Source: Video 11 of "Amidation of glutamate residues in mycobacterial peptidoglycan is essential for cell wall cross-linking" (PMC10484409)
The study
The authors use CRISPR interference in Mycobacterium smegmatis to lower MurT and GatD, the enzyme pair that amidates D-glutamate in cell wall (peptidoglycan) precursors, and examine growth, the cell wall and drug sensitivity. Adding anhydrotetracycline (ATc) switches the knockdown on; without it the cells still make MurT-GatD.

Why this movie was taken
It is one of a pair comparing uninduced and induced cells of the CRISPRi-MurT-GatD strain exposed to amoxicillin (20 µg/ml, described as sub-lethal) plus clavulanate (10 µg/ml, to block β-lactamases). File order suggests this is the uninduced (no ATc) member, but the file has no caption, so this is unsure. When the drug is added is not stated. Single greyscale transmitted-light panel, no fluorescence visible; live bacteria in a microfluidic device, 100x objective, one image every 10 min. Printed clock is hours:minutes, 00:00 to 13:40. Scale bar probably 5 µm (taken from the related figure).

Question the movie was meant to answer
How do the bacteria grow, and do their shape and survival change, over time with amoxicillin-clavulanate?

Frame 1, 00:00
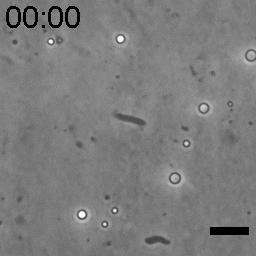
These are two *Mycobacterium smegmatis* rods, each bounded by a layered envelope whose load-bearing layer is peptidoglycan. Mycobacteria are known to insert new wall near the poles rather than along the sidewall, then divide at a septum, doubling roughly every three hours in rich medium. MurT-GatD amidates D-glutamate in the lipid-linked precursors, making them better substrates for the enzymes that cross-link the wall. Amoxicillin acylates the D,D-transpeptidases among these (the penicillin-binding proteins), while clavulanate protects it from the cell's β-lactamase. The experiment asks whether growth and division can continue when cross-linking is partly blocked; if this is the uninduced member of the pair, as file order suggests, amidation should be close to normal.

Both cells currently look structurally intact: they are uniformly dense, as expected when cytoplasm is retained, with smooth outlines and no bulge or ghost. The central rod is about 4.4 µm long if the bar is 5 µm, within the usual range, and shows no clear septum. The lower cell is shorter, about 3 µm, and bent mid-body; this could be natural curvature or an unresolved division site. The bright, ringed spheres are probably droplets or debris, not wall-deficient cells. One frame cannot show whether either cell is growing, or whether drug is present.

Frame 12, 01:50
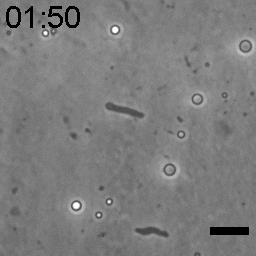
Both cells are growing: each lengthens without obvious widening, so new envelope is being added along the long axis. Assuming the 5 µm bar, the central rod goes from about 4.4 to 5.2 µm and the bent cell from just over 3 to about 4.5 µm. Relative to fixed surrounding specks, both ends of each cell have moved outward, which fits mycobacterial polar growth, though without a wall label it cannot exclude insertion elsewhere. The bent cell keeps its mid-body kink and is now wavy, as expected if older sidewall stays inert while the tips extend.

The central cell adds only about a fifth of its length, slower than a three-hour doubling would give. This could reflect adaptation to the device, early drug action or normal cell-to-cell variation; its initially blurred end makes the estimate rough. Neither cell has divided, bulged or lost density, so the wall is still bearing turgor. If drug is already present, it has not stopped elongation.

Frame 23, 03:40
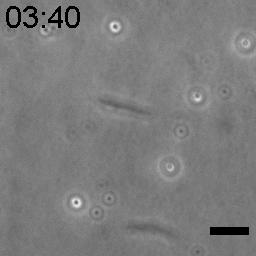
Both cells keep elongating, and the central rod has sped up. On the assumed 5 µm bar, it grows from about 5.2 to 6.7 µm by 03:20 and the bent cell from about 4.5 to 5.9 µm, roughly 1 µm per hour each. The central rod's slower start therefore looks more like adaptation than drug action, although the drug's timing is still unknown.

Polar growth is now better supported: both ends of the central rod advance by similar amounts, and at one end a narrower tip extends beyond the older, broader shoulder, as if fresh wall were laid down in front of inert sidewall. The narrow tip might be normal young wall or mild drug stress at the growth zone; the shape alone cannot say.

Neither cell shows division or bulging through 03:20. The faint cells at 03:40 reflect lost focus, which blurs the droplets too, so this is not evidence of lysis.

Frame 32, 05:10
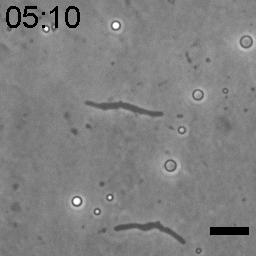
Both cells are elongating faster while still not visibly dividing, so wall synthesis and septation (or daughter separation) now seem out of step. On the assumed 5 µm bar, between 04:00 and 05:10 the central rod grows from about 7.8 to 10 µm and the bent cell from just over 7 to nearly 10 µm. That is roughly 2 µm per hour each, twice the earlier rate, and a length-doubling time near three hours. The central rod's narrow tip gets longer ahead of a shoulder that stays put, and its opposite end advances about as much, strengthening the case for growth at both poles.

Each cell has more than doubled its starting length. Amoxicillin may be hindering septal cross-linking, but delayed division without drug is also possible. The angular mid-body corners, sharpest in the bent cell, could mark septa whose daughters have not separated, or simply deformed sidewall. Neither cell bulges or ghosts, so the envelope still holds turgor.

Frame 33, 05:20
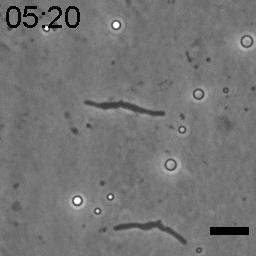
Both cells simply continue elongating, and neither visibly divides. Each gains roughly 0.3 µm on the assumed bar. Over one 10-minute step this is near measurement error, but it fits the earlier rate of about 2 µm per hour. After allowing for the slight drift of the surrounding specks, the tips still move outward while the older shoulders and corners keep their places along each cell, as polar growth predicts.

The bent cell's mid-body corner now stands out a little more, like the end of one segment projecting past its neighbour. In untreated mycobacteria, a finished septum breaks abruptly, often hinging the daughters into a V but sometimes leaving them aligned (PMC4999543), so this could be a completed septum starting to part. However, no gap is visible and the angle between the arms has hardly changed; image contrast also rises in this frame, which alone might explain it. Both cells remain dense and unbulged, so their walls still hold.

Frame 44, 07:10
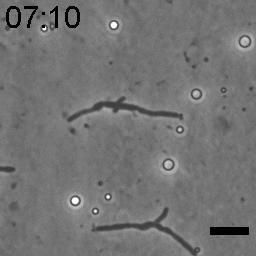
Both cells are now opening additional growth sites at mid-body while their original ends keep extending. The bent cell's corner, a mere stub at 05:20, lengthens steadily into a side arm of about 2.4 µm on the assumed bar, so image contrast alone no longer explains it. The central rod puts out a projection from its own corner, then a second on the opposite side by 06:50.

Because these arms arise where a septum is expected, they are probably new poles of daughters that have completed a septum but not parted, growing past each other. Depleting the septal hydrolase RipA in *M. smegmatis* gives branched chains, with most branches arising directly beside septa (PMC2262848). True branching of an undivided cell remains possible without a septal or membrane label, and amoxicillin interference with septal wall could cause either.

The central rod also bends at its old shoulder: from 06:30 to 07:10 its outer quarter swings by about 30°, faster than tip growth could reshape it, perhaps because a weak or septating site there yields to flow or to tip contact. The main axes reach about 15 and 14 µm, growing slightly above 2 µm per hour, and a third cell's tip extends into view from about 06:00. No cell lyses or bulges, so the wall stays turgor-bearing.

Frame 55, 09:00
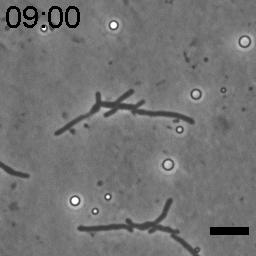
Both lineages now open a second round of growth sites, this time at quarter positions, about one division cycle after the mid-body sites. The central chain grows two such stubs from about 07:30 to 07:50, one at the shoulder that had already bent, each reaching roughly 1.5 µm on the assumed bar. In the lower chain the mid-body junction first gains its second arm by about 08:20, then quarter stubs follow until 09:00. Sites that double in number and subdivide the chain evenly favour completed septa whose new poles grow past each other, over random branching. In the lower chain, one segment's end now lies beside its neighbour's, apparently with a narrow gap between them.

If each junction is a septum, the central chain holds four cells of about 6 to 8 µm, plausible for growing *M. smegmatis*. Untreated daughters can also stay aligned after the septum breaks, when adhesion or confinement resists their rotation (PMC4999543), so delayed separation by amoxicillin remains only possible.

The third cell, straight at 08:30, is bent and re-angled by 08:50, perhaps its own hinge giving way. The original tips and mid-body arms all lengthen, and the central axis reaches about 19 µm. No cell bulges or ghosts, so any drug present is being tolerated.

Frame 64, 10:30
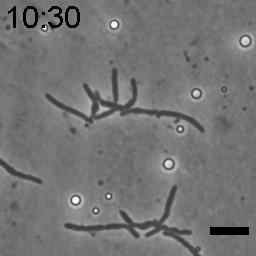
Daughters in the central chain are now hinging apart at their septa, resembling the abrupt V-type separation described in untreated mycobacteria (PMC4999543). Between 09:00 and 09:10 the upper mid-body arm swings upright while the arm below the axis barely moves, so what looked like one crossing rod belongs to two cells. The neighbouring quarter-site arm swings up by 09:30. The outermost cell turns about its inner end from 10:00 to 10:30, its free tip crossing from one side of the chain to the other. Pivots this fast cannot be tip growth; turgor and growth-related stress breaking the remaining wall at the junction is the likely cause. This makes true branching of undivided cells much less likely, at least at these sites.

The lower chain shows no comparable swing, but its arms lengthen and its original outer tip advances about 1.8 µm on the assumed bar. One short central segment there looks broader, about 1.2 µm, from either overlap or mild swelling. No cell lyses, so growth and division continue, with any drug effect still unproven.

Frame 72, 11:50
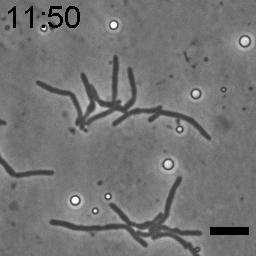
Cells are now completing division by abrupt snapping as well as by sliding past each other. The outermost cell of the central chain first swings a further 30° or so about its inner end by 11:10, then stays smoothly curved until 11:40. By 11:50 it has kinked sharply near mid-body, into two arms of about 4 to 4.5 µm on the assumed bar. The third cell, at the field edge, kinks just as suddenly. Neither showed a side stub first, so new-pole growth probably did not drive these bends. In untreated mycobacteria, such V-snaps follow septum completion, when stress cracks the last outer wall holding the daughters.

Meanwhile the other outer end of the central chain turns a small stub into two overlapping new poles, and a lower-chain cell near the field edge opens a junction from about 11:40, so sliding continues too. Free tips advance about 1.5 to 1.9 µm.

At the lower chain's first junction, where several new poles meet, a compact patch less dense than the rods grows from about 1.2 to 2 µm across; it may be overlapping daughters or a swelling cell. In the central chain one short segment is spindle-shaped, but it is the founder's old shoulder, about 0.9 µm wide since before the first side arms, so it fits inert sidewall rather than swelling. No cell lyses; growth and septation proceed, which weakens the case for drug-blocked separation.

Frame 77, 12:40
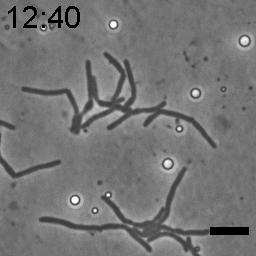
A third round of division is spreading through the population, and the new junctions act as flexible hinges. An upright cell in the central chain stays straight until 12:20, then is sharply kinked by 12:30 into arms of about 3.6 µm each on the assumed bar. The sudden near-midpoint bend fits another V-snap. In the third cell, the free arm swings one way by 12:10, then back past its starting angle by 12:40; the outermost central cell's free arm also reverses. Growth would not reverse like this, so residual wall probably still tethers the daughters while flow or neighbour contact moves them.

Near the field edge, the lower-chain junction opened before noon on the clock keeps sliding, one new pole now projecting well beside its neighbour's. The free arms of the outermost and third cells lengthen by roughly 1.2 µm, so growth continues too.

The compact patch at the lower chain's first junction widens slightly further, to about 2.2 µm, without bursting. Crowded new poles remain as likely as local swelling, since single cells cannot be outlined inside it. The central chain's spindle-shaped segment keeps its old width. No lysis is visible, so any drug present is not stopping growth or division.

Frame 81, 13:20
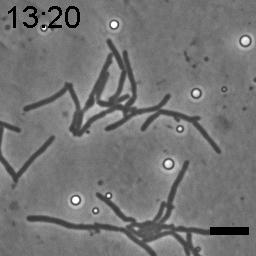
Cells that snapped into Vs are now growing new poles at their hinges, so snapping and sliding look like successive steps at one junction rather than alternative modes. The outermost central cell and the third cell, both kinked since 11:50, each gain a small corner stub by 13:20, probably the daughters' young poles extending past their wall tether. At the chain's opposite outer end, a fresh stub projects from the last bend by 13:10. The lower chain opens similar junctions in its long outer segment and its upright arm.

The hinges stay compliant: the third cell's free arm swings about 30°, fastest before 13:00. In the central chain, two adjacent arms lean over until one meets the kinked cell's tip at 13:00; that cell's free arm then straightens, probably pushed by contact.

The lower chain's outer tip advances about 1.7 µm on the assumed bar. The patch at its first junction, now about 2.5 µm across, keeps enlarging without bursting as arms around it lengthen, which suits a raft of crowded poles but does not exclude a swollen cell. No lysis is visible, so any drug present remains tolerated.

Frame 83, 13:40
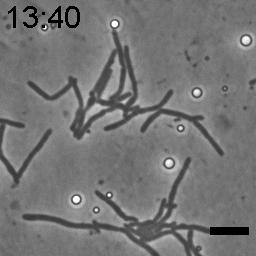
Another division round is reaching its mechanical finish: the outermost central cell's free arm, itself a daughter of the 11:50 snap, V-snaps near its middle. It stays gently curved until 13:30, then by 13:40 is bent about 80° into arms of roughly 3.5 µm each on the assumed bar. A change this abrupt is probably its last outer wall giving way over a completed septum. The snaps come under two hours apart, though septum timing is hidden.

At the older hinge two pole tips now project side by side, supporting sliding after snapping. The upright kinked cell straightens further as a leaning neighbour presses on it, as expected of a pushed, tethered hinge.

The lower chain's outer tip gains nearly 0.8 µm, still about 2 µm per hour. The patch at its first junction remains about 2.5 µm across, more than three rod widths, and unburst. Small bright gaps inside it lean towards several packed daughters, but a swollen cell among them cannot be excluded. The movie ends with sustained growth, repeated division and no visible lysis; whether that reflects drug tolerance depends on when drug was added and on the induced counterpart.

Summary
Mycobacteria lengthen by adding new wall near their poles, then divide at a septum; cross-linked peptidoglycan must hold turgor throughout. Here two intact rods first lengthened slowly, by about 0.5 to 1 µm per hour on the assumed 5 µm bar, then at about 2 µm per hour by 04:00. Their tips moved outward while older corners stayed put, which supports polar growth.

From 05:20 to 07:10, side arms appeared near mid-body, and from 07:30 to 09:00 at quarter positions, one of which had bent by about 30° beforehand. These were probably new daughter poles growing past each other while still attached, rather than true branches, because from 09:00 to 10:30 the arms hinged apart independently. From 11:50, rods kinked abruptly near their midpoints, probably as the last outer wall over finished septa cracked. Some of these hinges then sprouted pole stubs by 13:20, and another snap followed at 13:40. Meanwhile a compact patch grew at the lower chain's first junction, from about 1.2 µm across at 10:30 to 2.5 µm. By the end both founders had become branched-looking chains of linked cells, still growing, with a third lineage entering from the field edge. No lysis was visible.

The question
The movie answers this partly. The bacteria keep elongating and dividing for 13 h 40 min, and every lineage in view survives (compare 00:00, 05:10, 09:00 and 13:40). From 05:20 to the end the central chain's area doubles about every 2.8 h without slowing. Most cells remain dense, rod-shaped and of even width. Their main change is into attached, hinged chains (09:00, 11:50). Untreated *M. smegmatis* also V-snaps, or stays aligned when rotation is resisted (PMC4999543), so a drug effect on separation is unproven. The enlarging patch in the lower chain is the one possible sign of swelling, but crowded daughters explain it at least as well.

This fits tolerance of sub-lethal amoxicillin by cells with working MurT-GatD. The paper's next file, probably the induced counterpart, looks very different: its single rod lengthens from about 4.5 to 8.3 µm in 14 h, shows no division, and swells at both poles, its greatest width rising from 0.6 to 1.4 µm. Other work also finds that silencing murT/gatD raises β-lactam susceptibility (PMC10050696). However, drug timing and induction state are not stated in the files, and no drug-free control is identified.

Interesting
First, the earliest junctions opened by poles sliding past each other, whereas many later ones snapped, and free arms swung back and forth. A wall tether may outlast septation, with snapping depending on how much stress builds up before it breaks. In two pulse-labelled companion movies, side arms emerge at a labelled mid-body band, supporting a septal origin, although their drug status is not stated. I am fairly sure of the motions, less of the cause. Membrane and wall labels, with RipA depletion and drug-free controls, would test it.

Second, two broad structures probably mean different things. The central chain's spindle-shaped segment stayed about 0.9 µm wide from the founder's first hours, so it marks old, inert wall. The lower chain's patch grew steadily and was less dense than single rods; small gaps inside it lean towards packed daughters, but local wall weakening by amoxicillin is not excluded. Membrane dye with three-dimensional imaging would separate these, and a drug dose series would test dependence.

Third, growth accelerated early. Length-doubling times fell from about 6.6 and 4.1 h in the first two hours to near 3 h by 04:00, then held steady, so part of the later rise in µm per hour is simply longer cells growing in proportion. The early change might be recovery from loading, or adaptation to drug if it was already present. I am moderately sure of it, but only two cells show it. Fluorescent D-amino acid pulses with recorded drug timing, repeated without drug, would test both.

